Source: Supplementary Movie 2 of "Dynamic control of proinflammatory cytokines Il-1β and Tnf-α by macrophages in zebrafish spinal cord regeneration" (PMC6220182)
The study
The authors cut the spinal cord of zebrafish larvae at 3 days post-fertilisation with a needle tip, follow axon regrowth and swimming over the next days, and test what different immune cells and their signals do in repair.

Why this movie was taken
To watch neurons and macrophages together at the injury site in a living, anaesthetised larva. The animal is double transgenic, with no mutation or drug treatment mentioned: Xla.Tubb:DsRed labels neurons and their axons (red), and mpeg1:EGFP labels macrophages (shown in cyan; the paper notes that mpeg1 also marks microglia). Single panel, confocal time-lapse, 10 min between images, starting 6 h after the lesion. The movie description says 16 h, which fits the 93 frames; the Methods say 19 h. Time-lapse images were denoised. The paper's figures are lateral views with rostral to the left; this is not stated for the movie. A scale bar is drawn but its length is not given.

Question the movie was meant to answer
What do the macrophages and the axons each do around the injury site over time, and what relation, if any, is there between them?

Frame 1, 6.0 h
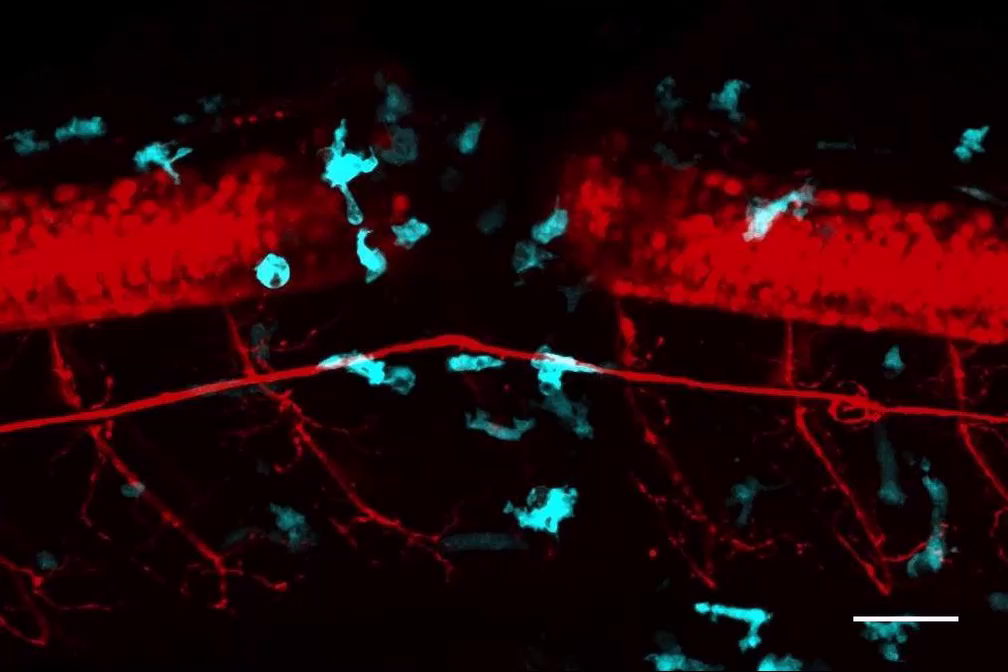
The zebrafish larval spinal cord normally carries continuous axon tracts between brain and trunk circuits, and its motor axons leave ventrally in each segment to drive the swimming muscle. Here the needle has cut it. Xla.Tubb:DsRed shows two stumps packed with neurons, and no labelled axon bundle visibly joins them, so this route for swimming commands is probably interrupted. Segmental motor nerves still branch into muscle on both sides. The continuous nerve running below the cord is probably the lateral line nerve, a superficial sensory nerve; it arches beneath the lesion but appears unbroken, so it should not be mistaken for regrown cord axons.

Macrophages have already reached the wound by 6 h. mpeg1:EGFP cells lie in the gap, at both stump edges and along the nerve, some branched, others compact. One rounded cell beside a stump has dark, unlabelled pockets, probably phagosomes holding debris. The dim, scattered DsRed at that stump's end suggests neurons damaged or lost there, though depth could also dim it. Cells overlying the cord could be microglia or superficial macrophages, since mpeg1 marks both.

The movie will test whether axons bridge the gap, and whether macrophages guide them, clear their way or simply share the space.

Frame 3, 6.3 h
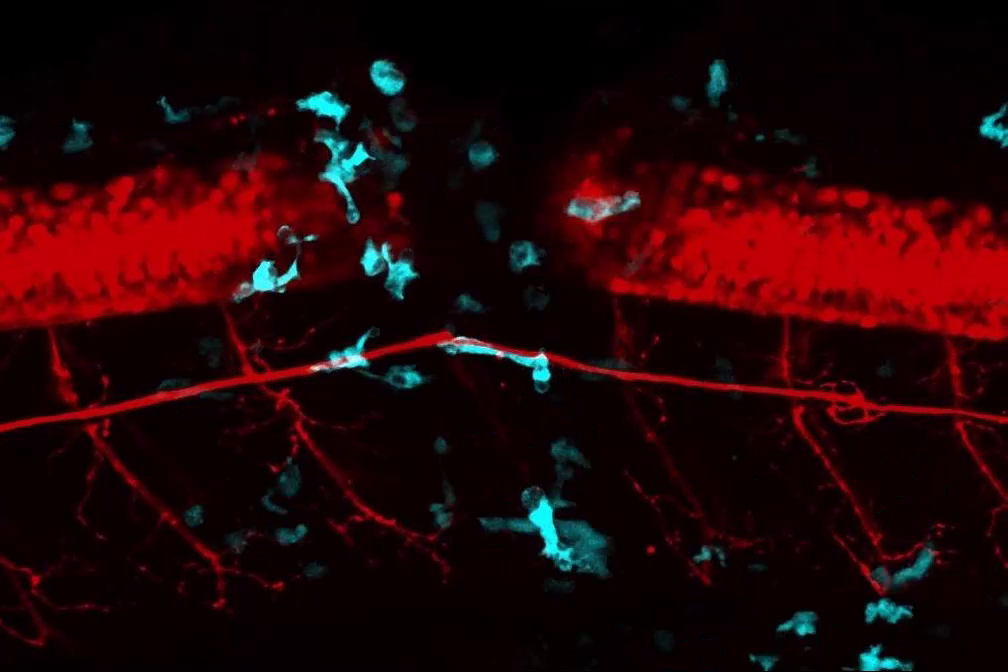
Macrophages are actively working the wound while the neurons stay still. Within 20 minutes most mpeg1:EGFP cells change shape, and many shift by about a body length, probably by actin-driven crawling. The rounded cell beside one stump barely travels; it turns lobed, then puts out a thin arm ending in a ring-like cup. With its earlier dark pockets, this fits a phagocyte sampling or engulfing debris, though no DsRed is visibly taken up. A macrophage below the nerve also carries a round, vacuole-like compartment, and another at the opposite stump appears to move from the gap onto the damaged tip.

Along the probable lateral line nerve, one macrophage spreads toward the arch, perhaps using the nerve as a track or inspecting it. The nerve looks thinner beneath that cell, but overlap could mask it, so this is not evidence of damage.

No axon visibly enters the gap. The motor branches hold their pattern, except that a bright bead on the motor nerve below the opposite stump fades, perhaps an early sign that axons there are breaking down. So far macrophage activity precedes visible regrowth, which does not show that it causes it.

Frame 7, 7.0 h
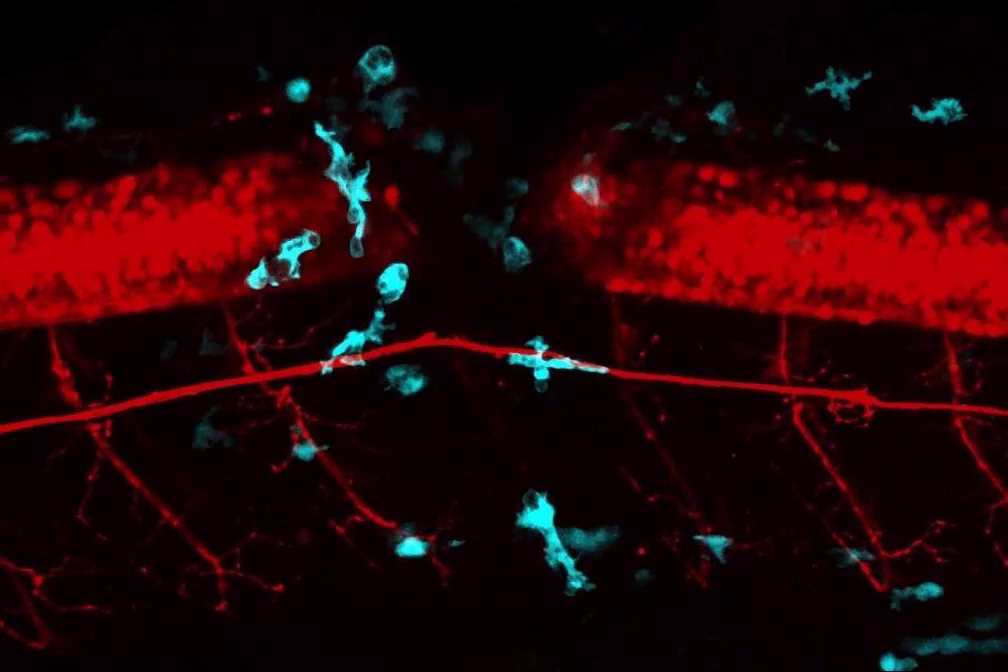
Macrophages at the wound now divide between staying put and roaming. At one stump, several round up around dark vacuoles, and one oval, vacuole-filled cell stays below the stump tip from 6.7 h, which fits phagocytes digesting debris. At the opposite stump, the macrophage on the damaged tip contracts from elongated to compact, while the DsRed around it keeps its brightness, so its stay has not yet visibly cleared neuronal material.

The macrophage on the probable lateral line nerve keeps its vacuole-bearing body in place. It withdraws and re-extends its arm toward the arch, then by 7.0 h reaches the other way, so it is probing rather than migrating. The uncovered nerve is continuous, so the earlier thinning was probably overlap.

By 7.0 h a thin DsRed process slants into the gap, starting just beneath a rounded DsRed body at the first stump's edge. It may be a first axon sprout, but a surviving fragment is possible; no macrophage lies along it. Elsewhere neurites are being lost: the faint motor nerve directly below the nerve's arch has dimmed by about a third since 6.3 h, while a distant motor nerve holds its brightness. Its axons were probably cut from their cell bodies and are degenerating.

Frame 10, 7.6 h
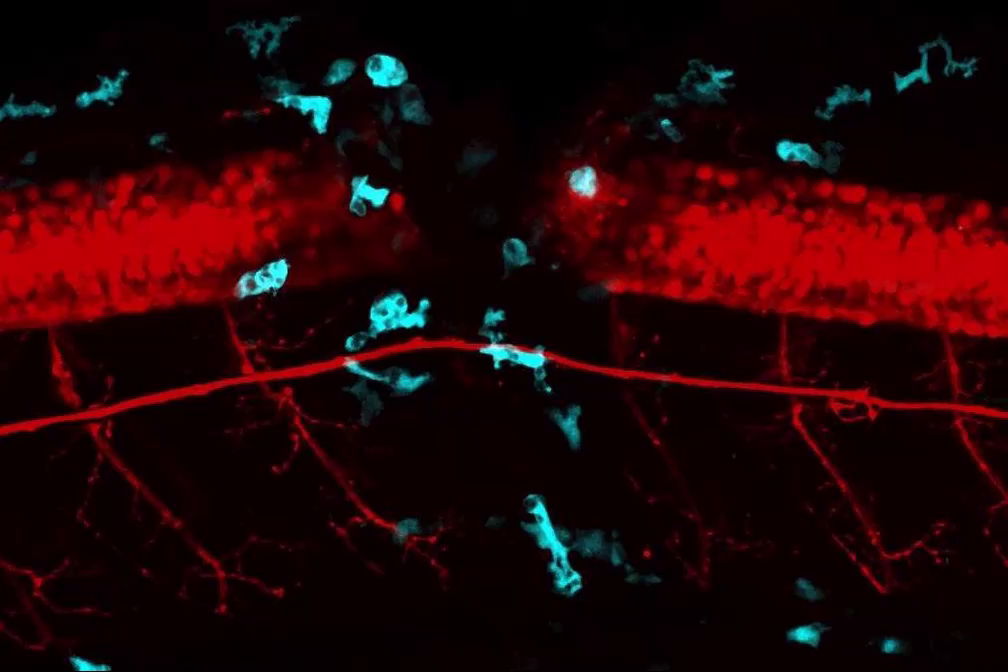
Macrophages at the wound look increasingly like cells digesting a meal, while the gap still holds no clear axon. Below the first stump, the oval phagocyte drops toward the probable lateral line nerve, meets the macrophage there by 7.4 h, and by 7.6 h a cell packed with round dark vacuoles lies just above the nerve. Another in the stump also becomes compact and vacuole-filled, probably because phagosomes are accumulating or enlarging.

At that stump's tip, a cluster of macrophages separates: one retreats dorsally, while another stays beside the rounded DsRed body, which remains uneaten; it could be a dying neuron or a swollen axon end. The thin DsRed process below it fades without advancing, so a surviving or degenerating fragment, or a shift in depth, now seems likelier than a sprout.

On the opposite tip, the macrophage spreads briefly at 7.2 h, then rounds up in place. The one on the nerve shifts modestly toward the arch, so it is crawling as well as probing; the nerve remains continuous. The faint motor nerve directly beneath the arch sinks to background by 7.6 h while more distant motor nerves persist, so its axons have probably fragmented.

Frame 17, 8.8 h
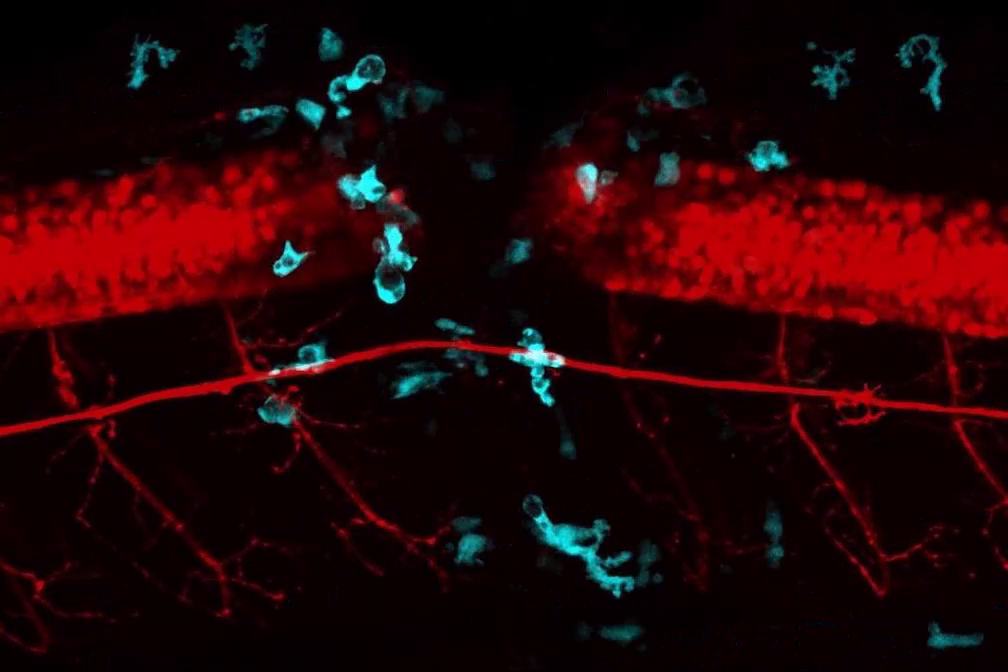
Macrophages keep converging on and rearranging at the first stump, still without a visible axon crossing. The vacuole-packed mass above the nerve resolves into a rounded cell and an elongated one. A thin strand joins them at 8.1 h, then is gone as the rounded cell moves up to the stump tip, now with one large dark vacuole. Its phagosomes may have fused while digesting debris. The elongated cell slips along the nerve away from the lesion.

The compact body inside the stump also separates in two by 7.7 h, and one part crawls to the tip. I earlier read each body as one cell; overlapping cells seem likeliest, though division is possible.

The macrophage beside the rounded DsRed body stretches past it, then rounds up by 8.8 h. The body persists, partly covered, so engulfment remains unproven. On the opposite tip, the macrophage holds its post, perhaps retained by local debris. The macrophage at the nerve's arch extends arms off and along it but remains attached, and the nerve stays continuous.

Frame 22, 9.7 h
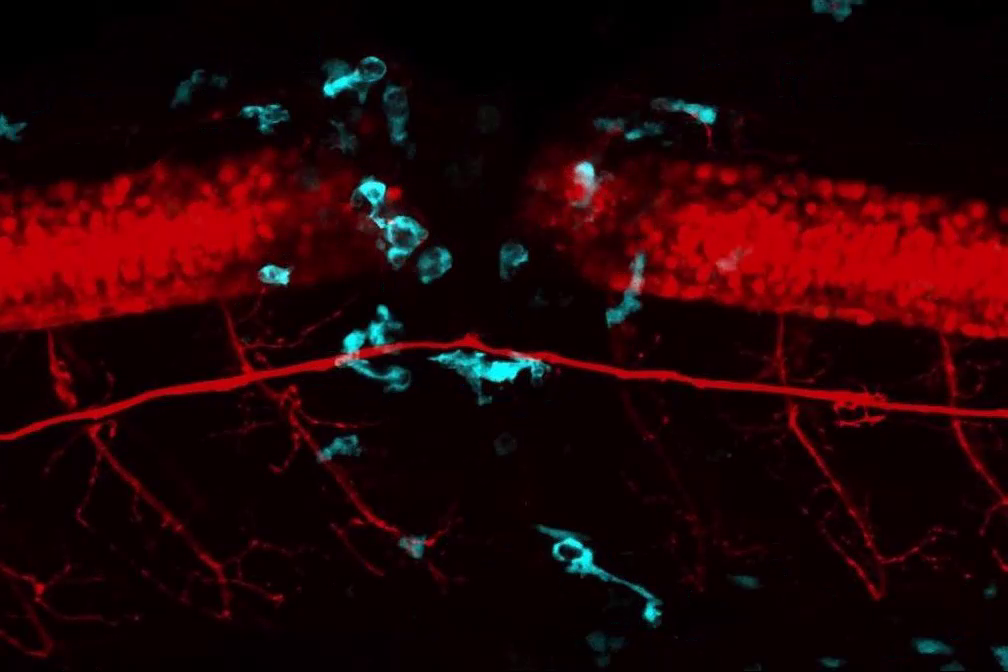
Macrophages are regrouping around two sites, the first stump's tip and the nerve's arch, and no axon yet bridges the cord. At the stump tip, the vacuole-filled phagocyte moves up by 9.1 h and joins a chain beside the rounded DsRed body. From 9.3 h another vacuolated macrophage stands clear of the chain in the gap. The body remains outside them, so contact has not led to visible engulfment.

One macrophage crosses the opposite stump dorsal to ventral by 9.7 h, while the cell at that tip stays, so local retention is not general there. Above this stump a thin DsRed process arches into view by 9.3 h with a macrophage along it; only a short piece shows by 9.7 h. Retraction, clearance or a depth shift could explain this.

Beneath the arch, two macrophages meet and spread along the probable lateral line nerve. From 9.5 h the nerve carries a small peak there, perhaps a sprout or local tugging; it remains continuous.

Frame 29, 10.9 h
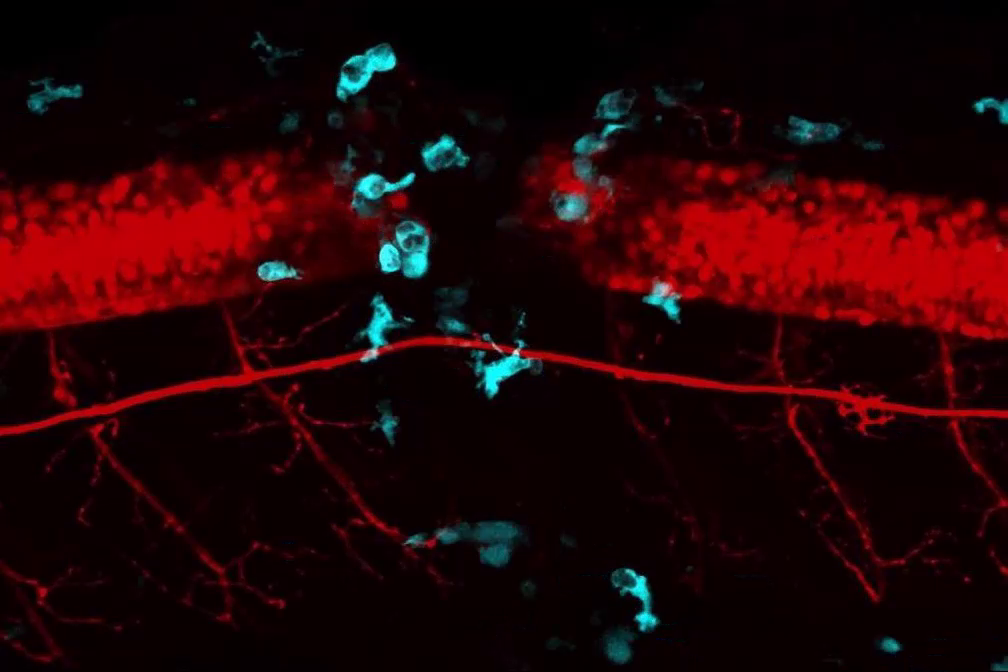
Macrophages keep gathering at the wound while the cord stays unbridged. At the first stump, the chain and the lone vacuolated cell beside it draw together by 10.5 h, leaving a tight clump of rounded, vacuole-filled cells, probably phagocytes held where debris is dense. Another macrophage descends from the dorsal side into the gap by 10.5 h and stops. The one beside the rounded DsRed body reaches an arm past it by 10.9 h, yet the body remains uneaten.

Macrophages also line up from above the opposite stump down to its tip, suggesting recruitment there too. The thin DsRed process above this stump is visible again as a loop, so its earlier shortening was probably overlap or depth, not clearance.

At the nerve's arch, the peak flattens by 9.8 h, leaving a faint DsRed speck above that is gone by 10.9 h. A small retracting sprout or shed fragment fits better than tugging. Macrophages meet there, part, then one sends arms across the intact nerve.

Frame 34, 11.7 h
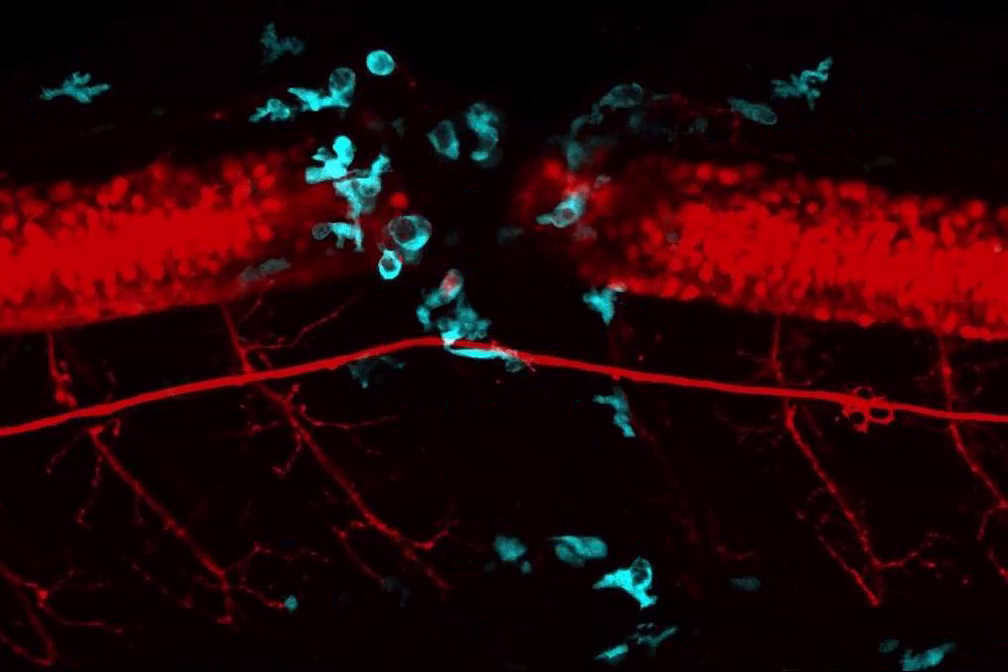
Macrophages now give the first good evidence of taking up neuronal material. At 11.4 h a DsRed patch appears just below the vacuolated clump at the first stump. By 11.6 h it lies within the outline of a macrophage in the gap, and by 11.7 h the two have moved together toward the nerve's arch. Travelling together fits engulfed debris better than chance overlap. Its source is unclear, but it is not the rounded DsRed body, which stays exposed in place.

More phagocytes gather at this stump. One stretches up from the nerve at 11.0 h and merges into the clump by 11.2 h, while another crawls from inside the stump to the tip by 11.6 h, perhaps drawn by signals from dying cells. The macrophage on the opposite tip elongates but stays.

At the arch, a macrophage flattens along the intact nerve by 11.7 h, with fine DsRed wisps at its end, either a small sprout or fragments. No axon crosses the cord gap, so clearance still precedes visible bridging.

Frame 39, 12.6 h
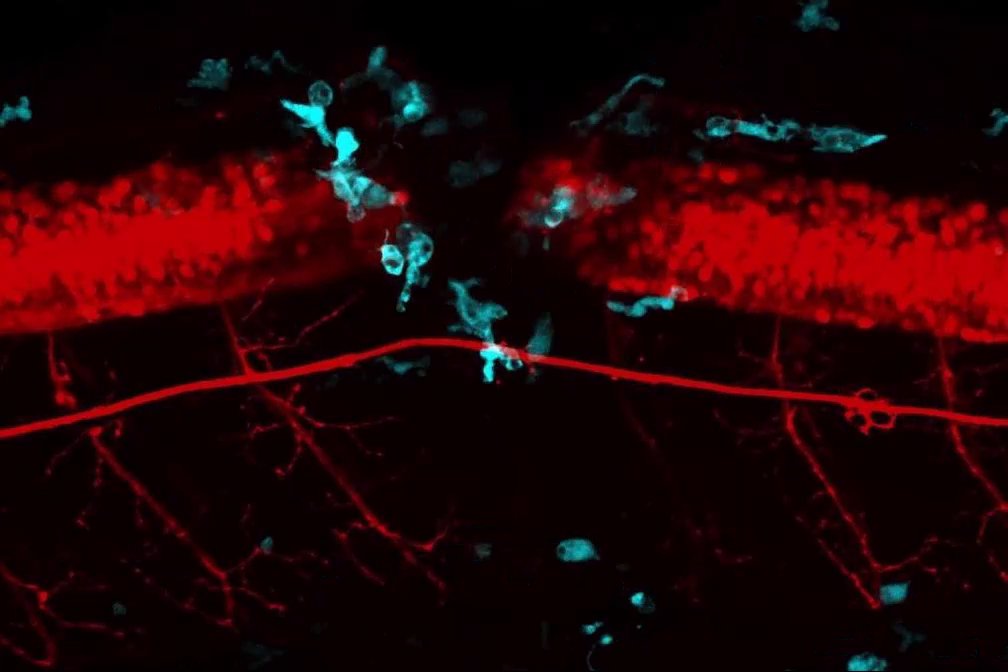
A macrophage carrying DsRed now crosses the wound, which strengthens the case for engulfed neuronal material. The DsRed stays inside the cell as it rounds up near the first stump at 11.9 h, turns back by 12.1 h, crosses the gap by 12.3 h and joins the macrophage at the opposite tip by 12.4 h. By 12.6 h the cells there overlap too much to say which holds the cargo. So phagocytes can carry debris between stumps rather than digest it where they took it up; what draws this one across is unknown.

At the first stump, a macrophage touches the rounded DsRed body at 11.9 h, then leaves dorsally without it; another reaches it by 12.6 h. Contact alone is evidently not enough for uptake; the body may still be viable or not yet display "eat-me" signals.

Below the opposite stump, the motor nerve in the ventral muscle has fallen to about a third of its 6 h brightness, while more distant motor nerves keep about three quarters. Its axons are therefore probably degenerating, beyond general bleaching.

The macrophage flattened along the probable lateral line nerve gathers by 12.6 h into a branched cell with ring-like cups beside the DsRed wisps. The nerve stays continuous, and no axon visibly follows the crossing macrophage.

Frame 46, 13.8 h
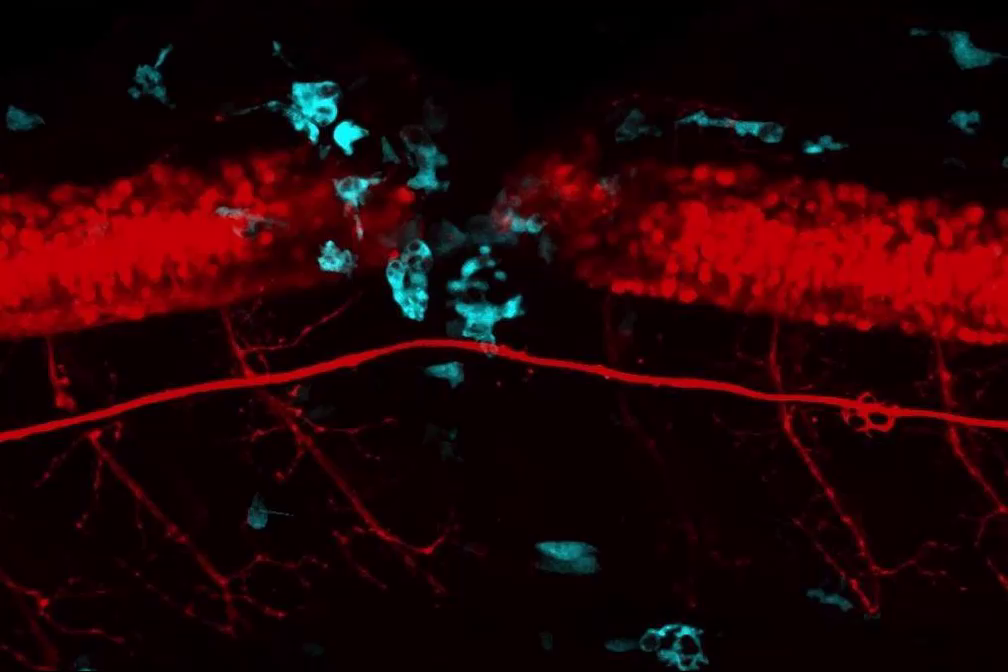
Macrophages are now filling the gap from both sides, and the only continuity forming between the stumps is cellular, not axonal. From 13.5 h, cells from the nerve's arch and the opposite tip spread toward each other, and by 13.8 h dim mpeg1:EGFP bodies nearly span the stumps. No labelled axon lies among them, although a narrow, dim DsRed edge at the opposite tip now tapers farther into the gap; this could be neurites growing or damaged cord tissue spreading. The vacuolated phagocytes at the first stump stay put, packing into one multi-vacuole clump, probably still digesting debris.

Other macrophages keep patrolling. One leaves the first stump's chain by 13.3 h and moves back over damaged cord. Another climbs from the opposite stump's ventral edge to its dorsal side between 12.8 and 13.5 h, within or over the cord. The macrophage beside the rounded DsRed body stretches onto it from 13.3 h, partly covers it at 13.7 h, then withdraws, leaving it uneaten again.

On the intact nerve, the spread macrophage draws back to a small contact. The DsRed cargo carried across earlier can no longer be followed, so its digestion remains unproven.

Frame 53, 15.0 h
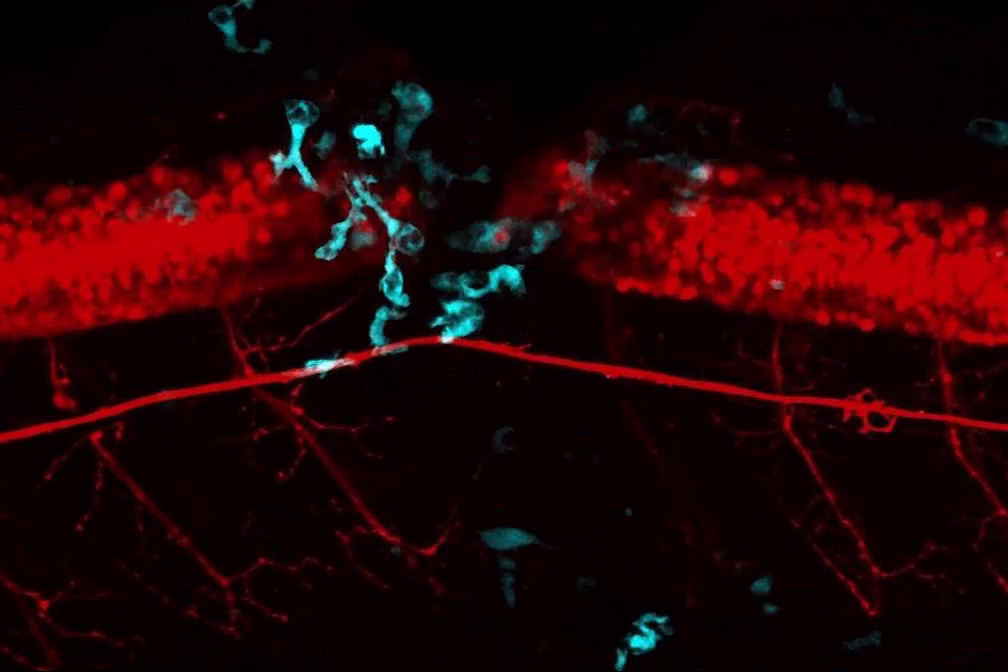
Macrophages keep working at the wound while the vacuole-filled phagocytes there loosen into crawling cells. The clump at the first stump resolves into two cells by 14.2 h. One moves up into the stump tip by 14.7 h, and by 15.0 h elongated macrophages form a chain from the stump to the nerve. Digestion evidently does not stop these cells migrating.

A bright macrophage rises into the ventral muscle by 14.2 h, is still there at 14.5 h and is no longer distinct at 14.7 h. At 14.7 h a macrophage straddles the nerve's arch, then is drawn up into the gap by 14.9 h. A similar bright cell already stood in the gap above the arch at 14.5 h, so this is more simply a wound cell reaching out and withdrawing than a new recruit from the muscle. Another, probably from beneath the arch, flattens onto the nerve by 14.9 h; the nerve stays continuous.

Near the opposite tip, a dim macrophage encloses a DsRed spot from 14.0 h to 15.0 h. Its long association favours engulfed material over chance overlap; it could be local debris or the cargo carried across at 12.4 h. The rounded DsRed body remains uneaten despite another visit. No axon bridges the gap, so the macrophage chain has not yet served as a visible axon scaffold.

